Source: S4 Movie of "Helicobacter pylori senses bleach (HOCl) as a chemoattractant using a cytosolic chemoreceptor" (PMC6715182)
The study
The authors purify the cytosolic chemoreceptor TlpD with its signalling partners CheW and CheA to test candidate ligands, including oxidants made during inflammation such as hypochlorous acid (HOCl, bleach). They also film live H. pylori and track their swimming paths by software, counting abrupt direction changes (reversals).

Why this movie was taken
It is a control for the swimming assays. The bacteria are strain G27 mutated in cheA, the gene for the kinase that passes chemoreceptor signals towards the flagella. They were mixed with PBS buffer (pH 7) only; a companion movie shows the same mutant with HOCl. There is one panel, in greyscale transmitted light (the methods say brightfield, 20× objective, 37°C), with no fluorescent marker. The methods give 25 frames per second and 30 s recordings; no clock is printed, and whether this file keeps that length and speed is not stated. Scale bar 100 µm (printed as "100 uM").

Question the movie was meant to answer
How do bacteria lacking CheA move in plain buffer, and how often do they change direction?

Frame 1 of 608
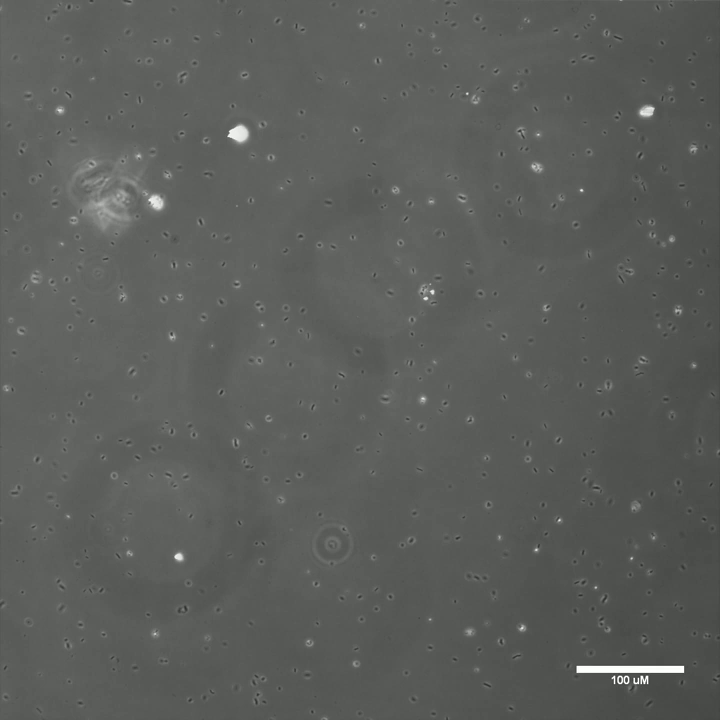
These are *Helicobacter pylori*, stomach bacteria that swim by rotating a bundle of sheathed flagella at one cell pole. Work on this and related species indicates that chemoreceptors, including cytosolic TlpD, act through CheW to control the kinase CheA. CheA phosphorylates CheY, and CheY-P binds the flagellar motor and promotes the switch from counterclockwise to clockwise rotation, so a cell pushed forward by its flagella backs up. Ligands steer the cell by raising or lowering CheA activity and so changing how often it reverses.

This mutant lacks CheA, so the motors should still turn but receive little or no CheY-P. The expectation is long, smooth runs with few reversals. Buffer alone gives the baseline for judging whether HOCl can alter swimming without this pathway.

At the start, several hundred bacteria are dispersed through the field, mostly as separate short rods a few micrometres long, seen by their refractive contrast without any label. Some are sharp and others haloed or blurred, so they probably lie at different depths, free to swim in and out of focus. A few paired bodies may be dividing cells or neighbours, and the small clusters are probably aggregates. One still frame cannot show which cells are swimming or reversing.

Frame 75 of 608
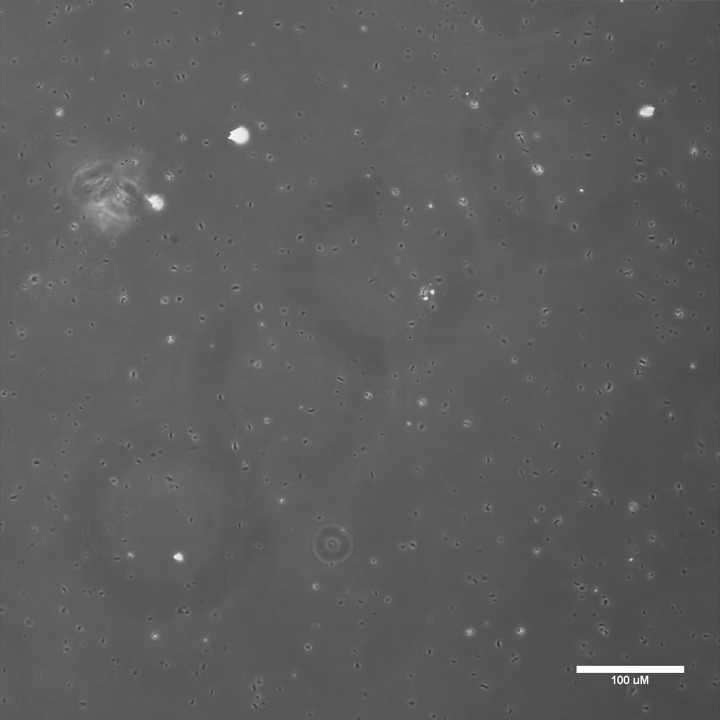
A small minority of these cheA mutants are swimming, in smooth and nearly straight runs, while most only jiggle and drift. Over about 3 s (at 25 frames per second), some 20 cells can be followed from frame to frame at roughly 17-45 µm/s. The longest run covers about 105 µm in under 2 s without a turn. Motors turning without CheY-P should give such runs: in other work, *H. pylori* lacking CheY swam as though their flagella turned only counterclockwise (PMC7834020).

One swimmer does change direction sharply. It seems to swing round by about 150° within 0.3 s, runs on at a similar speed, then turns again where it meets two resting rods. Contact could explain the second turn; for the first, a brief motor reversal and a tight curve look alike here.

Most other cells end only about 2-3 µm from where they began, within reach of Brownian motion plus a slow drift, and many change tilt. Losing CheA should stop switching without stopping the motors, so stalled flagella, low energy or handling damage are likelier reasons for their lack of thrust.

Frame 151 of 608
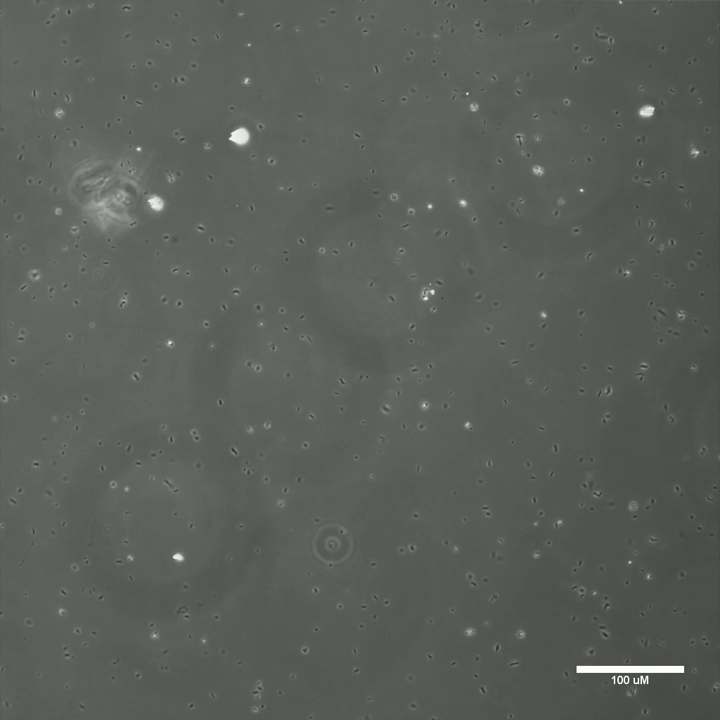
A minority of the cheA mutants keep swimming in long runs, while most are still carried and turned by the fluid. Over about 3 s (at 25 frames per second), some 20 cells run at about 15-50 µm/s along nearly straight or gently curved paths. One covers about 100 µm in 2.4 s, then slows and appears to loop beside a resting cell. A second moving body crosses it there, so a reversal cannot be told from a curved turn.

Another cell circles on the spot, about 8 µm across and once every 0.8 s or so, always in the same sense. It is probably tethered or held at a surface with its motor working, and a steady sense of rotation is what a motor that does not switch would give.

Cells around the large aggregate shift only about 1-4 µm, mostly the same way, as slow flow with Brownian jitter would carry them; flagellar thrust would send each along its own axis. Several rods also become rounder or brighter, probably by tipping end-on or shifting in depth. These cells lack effective thrust for some reason other than losing CheA, since others with the same mutation swim well.

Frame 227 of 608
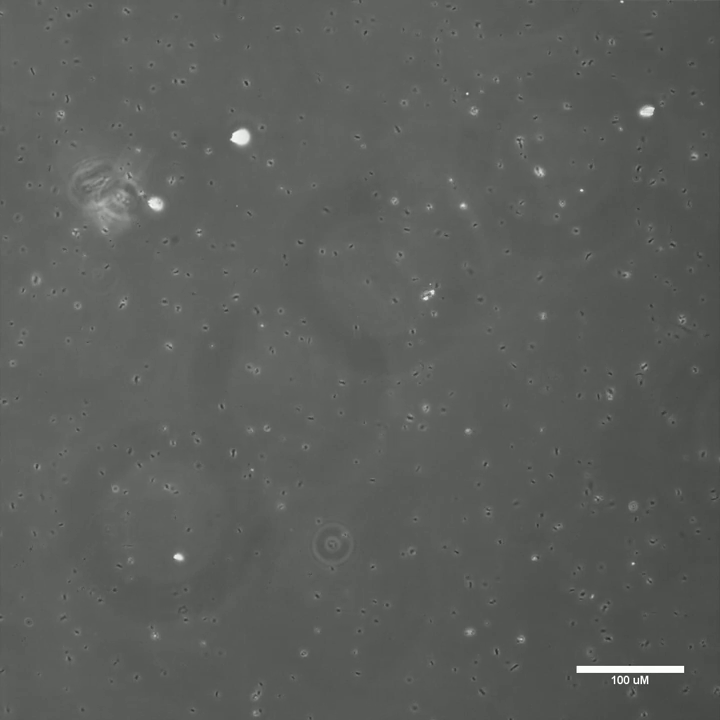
Swimming and passive cheA mutants remain side by side. Over about 3 s (at 25 frames per second), some 20 cells run at about 15-55 µm/s, nearly all in straight or gently curved paths. From the place where the 100 µm runner looped, a cell now heads back almost along the same line for about 100 µm at 47 µm/s. It may be that runner, which would make this a turn-back of some kind, but the two cells that crossed there cannot be told apart for certain. The cell circling on the spot keeps its sense of rotation.

Most other cells drift in a slow shared flow. Rods around the large aggregate mostly end within about 6 µm, in much the same direction whichever way they point. The aggregate barely moves, so it probably rests on or near the glass; fluid moves more slowly near a surface, so the range of drift may partly reflect the cells' different depths.

In the small cluster, the dark rods tilt from nearly upright to diagonal while the bright points beside them stay put. These cells are probably anchored and swung by flow, Brownian motion or weak flagella.

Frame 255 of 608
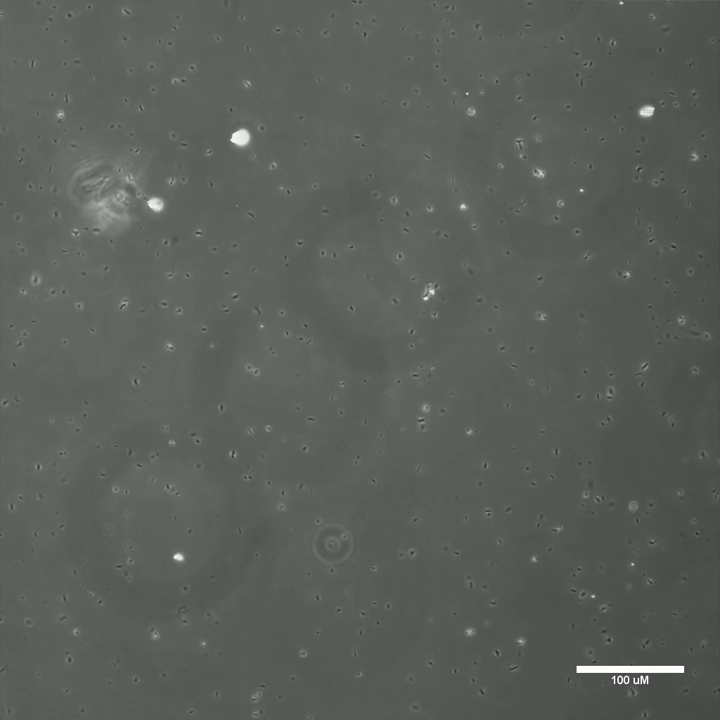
Most cheA mutants still show no effective thrust, while a few swim steadily. Over roughly 1 s (at 25 frames per second), cells around the large aggregate mostly shift less than 2 µm, with a few moving against the general trend, so Brownian jitter competes with the weak flow.

About nine clear swimmers cross the field in the same second, at around 15-50 µm/s. One, to the left of the lower half of the field's centre, advances about 54 µm in a nearly straight line, far beyond any drift. Flagellar motors therefore work without CheA in these cells, and nearly straight runs are what they should make with little or no CheY-P.

The circling cell still turns about its fixed spot. None of the clearest runs turns back within this interval, but a second is too short to set the mutant's reversal rate.

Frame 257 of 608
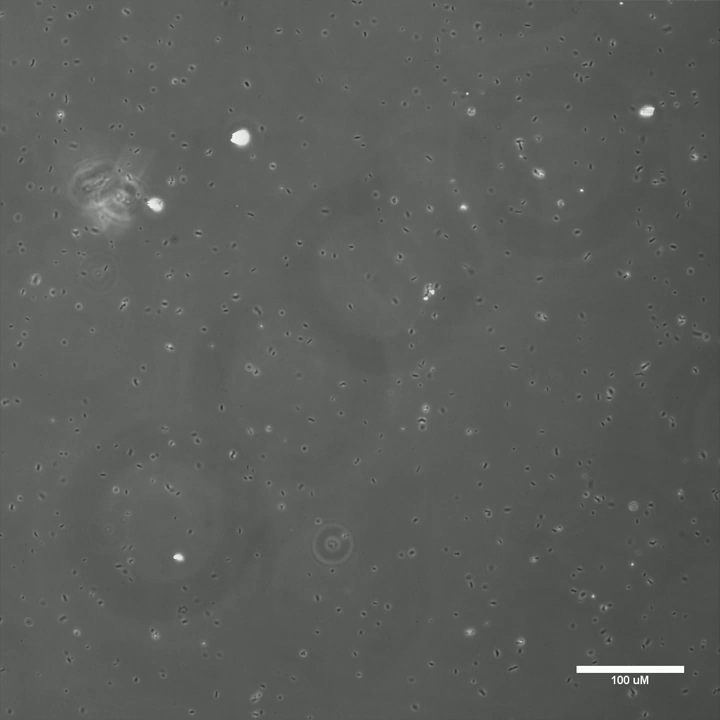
The cheA mutants barely move over these two frames (about 0.08 s at 25 frames per second): cells around the large aggregate stay within about 0.5 µm, as jitter and slow drift would predict. Even a cell swimming at 50 µm/s would cover only about 4 µm in this time, so the interval cannot reveal runs or score a reversal.

Many cells change profile in the same step, and the background texture changes with them. This is a refresh of the compressed video, which recurs at regular intervals, rather than anything the bacteria or the focus did. Several rods look sharper or more fully turned simply because small changes of tilt were not drawn until now.

Slight changes of profile are therefore weak evidence for tipping or rolling, and appearances or disappearances at such a step mean little. The evidence for drift and for swimming rests on displacement followed over many frames and still stands.

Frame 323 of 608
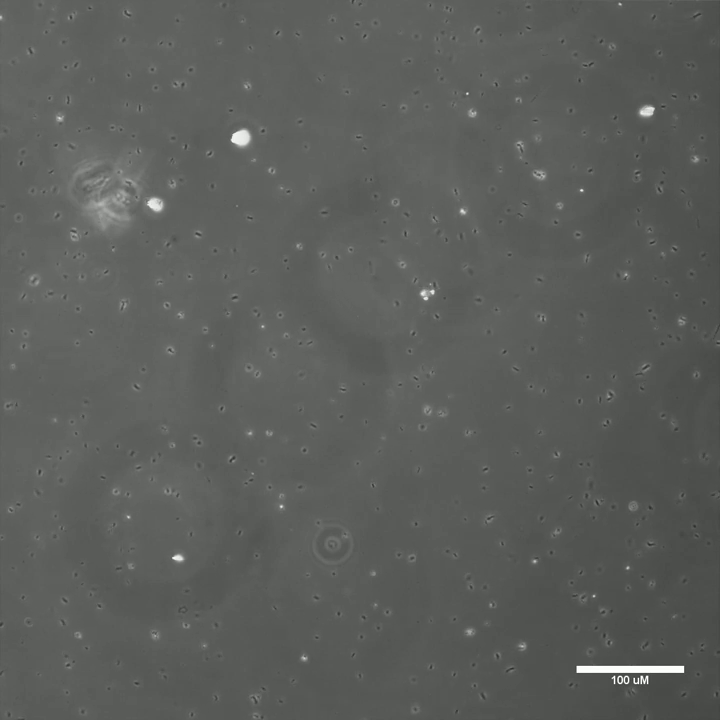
The cheA mutants stay divided between a few swimmers and many passive cells. Over about 2.6 s (at 25 frames per second), some 20 cells run at about 17-60 µm/s, the longest ending about 65 µm from their start. Most keep a straight or gently curving line, as expected of flagella that push without being told to reverse.

The cell that had been circling on the spot stops early in this interval and then holds a fixed tilt. Its motor may have stalled, or the cell may have stuck to a surface; a stop is not a reversal.

Cells around the large aggregate shift only about 0.5-5 µm, almost all one way whatever their orientation, as slow flow would carry them. Some also rotate: one rod to the left of the aggregate turns from lying nearly across the flow to nearly along it, which Brownian rotation could do within seconds without working flagella.

The small cluster keeps its place but looks more compact as its rods swing or tip toward the viewer, in keeping with cells that are held at one point.

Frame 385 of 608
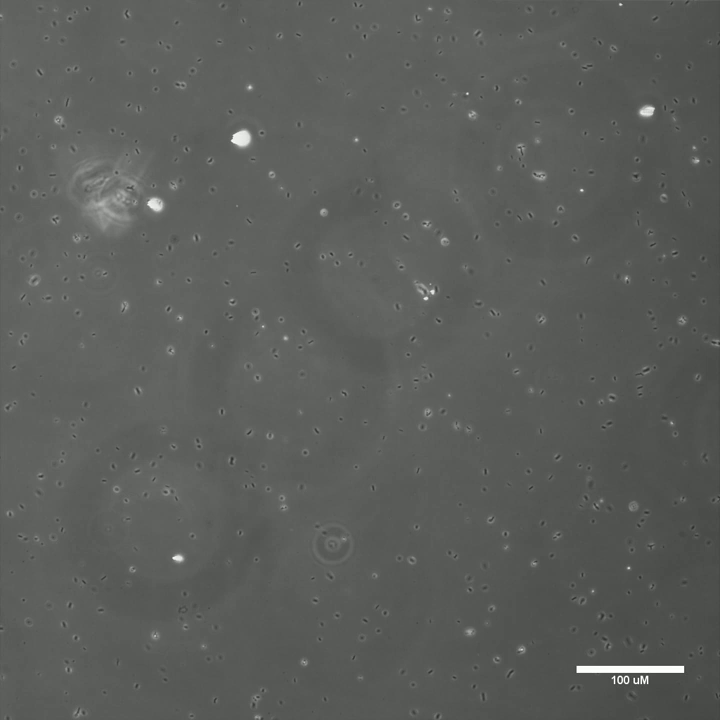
Some two dozen cheA mutants can be followed swimming here, while most still drift passively. Over about 2.5 s (at 25 frames per second), these swimmers move at about 15-65 µm/s. The longest runs end about 115 µm from where they started, with hardly a bend, which is the smooth swimming expected when little CheY-P reaches the motors.

A slower case is the bright body above the small cluster, which travels about 35 µm mostly across the flow at some 14 µm/s. Its neighbours hardly move, so weak flagellar thrust is the likeliest cause. It shows no turn back.

Cells around the large aggregate mostly shift 1-4 µm with the slow flow. The small cluster, compact earlier, opens as dark rods splay from it while the bright points stay put. These cells are probably anchored and swinging into side view, which flow, Brownian motion or weak flagellar rotation could cause.

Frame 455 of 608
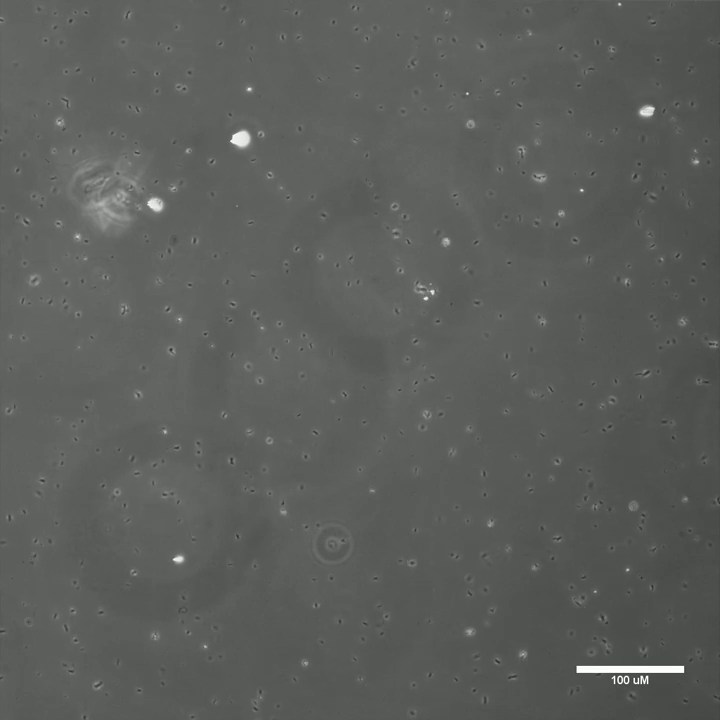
More cheA mutants are swimming in view now than at the start, though they are still a small minority. Over about 2.8 s (at 25 frames per second), close to 40 runs can be followed, at about 15-60 µm/s, with around twice as many swimmers in view at any moment as in the first seconds. One sweeps about 135 µm in 2.5 s along a gentle curve. Cells may be entering the focused depth or recovering motility; the movie does not say which.

The bright body above the small cluster travels another 25 µm or so across the flow at 10-15 µm/s, then nearly stops beside two neighbours that hardly move. A weakening motor, contact with the glass or those cells, or a turn toward or away from the viewer could explain this; it does not turn back.

Cells around the large aggregate shift only about 0.5-4 µm, mostly the same way despite pointing differently. In the small cluster, the rods swing to a new angle while the bright points hold their places, supporting the idea that these cells are anchored.

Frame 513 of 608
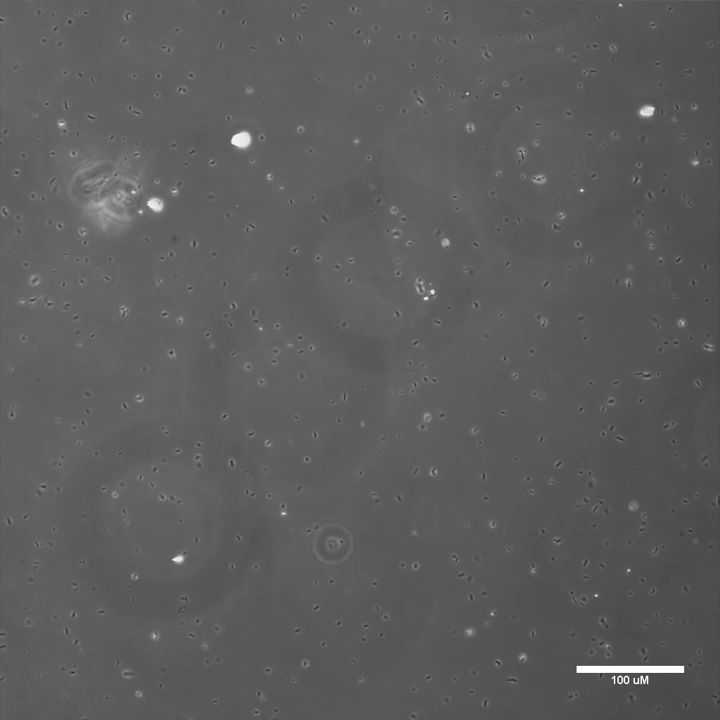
One cheA mutant turns back on itself here, the clearest direction change by a swimmer so far. After a steady run at about 24 µm/s it slows to about half that or less, all but halts for some 0.3 s, and then leaves at 20-25 µm/s close to the path it came by. It goes out of focus as it turns, so a motor reversal cannot be told from a tight U-turn in depth. A reversal without CheA would need some other source of CheY-P or a spontaneous motor switch.

Other swimmers, about 25 runs over some 2.3 s (at 25 frames per second), mostly hold nearly straight lines at about 15-55 µm/s; one covers 87 µm in 1.5 s. Turning back is therefore the exception.

Most cells are still carried by the fluid: those around the large aggregate shift about 1-4.5 µm, mostly the same way. In the small cluster, the dark rods swing closer to upright while the bright points hold their places. They are probably still tethered, and swinging at an anchor is not a reversal.

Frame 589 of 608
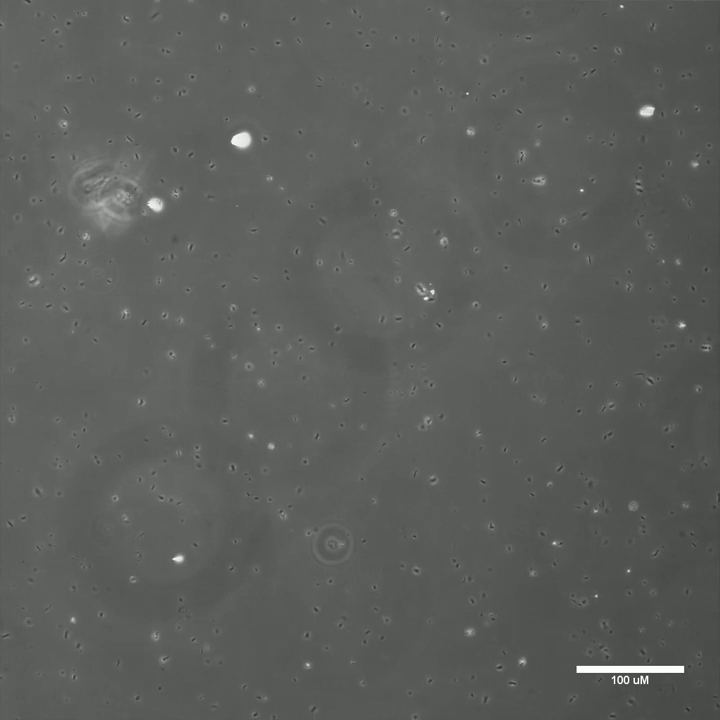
Swimming is at its busiest so far, yet most cheA mutants still make no headway. Over about 3 s (at 25 frames per second), nearly 60 runs can be followed at about 15-55 µm/s, with some 20-25 swimmers in view at once among roughly 500 bodies. Their paths are nearly straight or gently curved, as expected of motors seldom switched. The cell that turned back earlier simply runs on past its resting neighbours, its new direction away from where it turned lasting to the end of the interval.

One swimmer close to a crowd beside a bright aggregate seems to back away, but it crosses a neighbour there, so contact or mistaken identity could explain it.

The passive cells keep drifting at the same slow rate across the field. Around the large aggregate they move about 1-4.5 µm, less uniformly, so Brownian jitter is more apparent there. A small, faint body comes up to a rod below the aggregate; it moves far more than its neighbours and is probably a slow swimmer.

The small cluster's rods lean diagonally again while its bright points stay put, as tethered cells would.

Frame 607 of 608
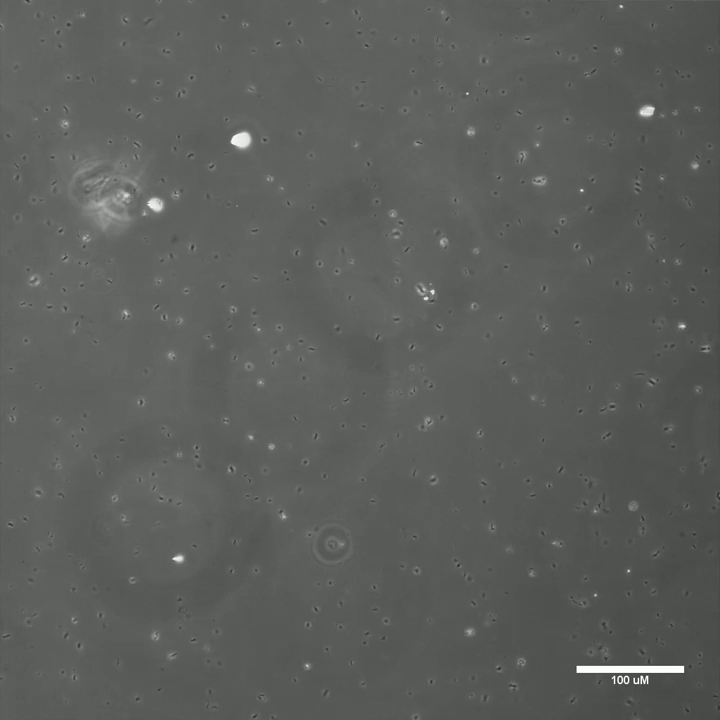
The cheA mutants end the movie as a mixed population: a few per cent swimming, the rest passive. Over about 0.7 s (at 25 frames per second), some 20 swimmers move on, typically at about 12-60 µm/s, without a clear turn back. Most cells around the large aggregate shift only about 1 µm, within reach of Brownian jitter and slow drift.

The small body beside the rod below the aggregate swims off. Followed through the frames between, it leaves the rod, curves aside and ends about 17-18 µm away as a faint, thin rod nearer the aggregate. That is about 25 µm/s, an ordinary flagellar speed, and its path bends smoothly rather than reversing.

Motors therefore turn without CheA in the cells that swim, and those cells mostly run smoothly. The cells without runs can say nothing about reversals, because a reversal needs a run.

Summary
In *H. pylori*, receptors such as TlpD are thought to steer swimming through CheA. CheA phosphorylates CheY, and CheY-P promotes reversal of the flagellar motor. Losing CheA should suppress reversals without removing thrust.

At an assumed 25 frames per second, this file lasts about 24 s. Most of the roughly 500 bodies in view showed no sustained thrust. They jittered, turned and drifted, typically about 19 µm in total and mostly the same way whatever their orientation, which implies slow flow. The large aggregate crept about 6 µm, so it is not firmly fixed.

A few per cent swam throughout: about 10 could be followed at once in the first 10 s and about 20-25 near the end. They moved at around 30 µm/s (mostly 15-60), in straight or gently curved runs of up to more than 100 µm. Slower movers included a bright body that travelled about 60 µm at 13-18 s and then nearly stopped. Rods in the small cluster swung around bright points that held their place. The sudden sharpening near 10 s was a refresh of the compressed video, not a change in cells or focus.

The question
In buffer, most cheA mutants here drift passively, but those that swim run smoothly and rarely turn back. Sharp turns were few. One cell seemed to swing round by about 150° near 1 s, one may have looped back near 5-6 s, and one halted and retraced its path near 20 s. The same strict automatic count of sharp turns between straight legs gave about 0.006 per second of swimming here (2 in 315 s, one of them doubtful) and about 0.11 in the companion wild-type movie in buffer. The count misses some turns, including the first two above, and the wild-type field is far more crowded, so the ratio is only approximate. It agrees with other reports that cheA mutants of this strain reverse little (PMC11237671). This movie alone cannot show whether HOCl acts through CheA.

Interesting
1. *Most cells lack thrust.* Deleting CheA should not cause this, and the same mutant swims much more in the companion HOCl movie, so the sample or its handling is the likelier cause. Low energy or lost flagella are possible. I am confident of the difference but not of its reason. Test with repeat preparations, flagellar staining and membrane-potential dyes, beside a motor-dead mutant.

2. *A few swimmers turn back without CheA (clearest near 20 s).* CheY might be phosphorylated another way, the motor might switch spontaneously, or the cell might make a U-turn in depth. I am sure of the change of path near 20 s but not that the motor reversed. Test with 3D tracking and labelled flagella in cheA, cheY and wild-type cells.

3. *One cell circles on the spot in one sense for several seconds, then stops near 11 s.* A tethered or surface-held cell with an unswitched motor would do this. I am fairly sure of the constant sense, less sure of tethering. Test with high-speed imaging of tethered cells, adding a protonophore to stop the motors; cheA motors should turn one way only. The same test would show whether motors drive the swinging rods of the small cluster.

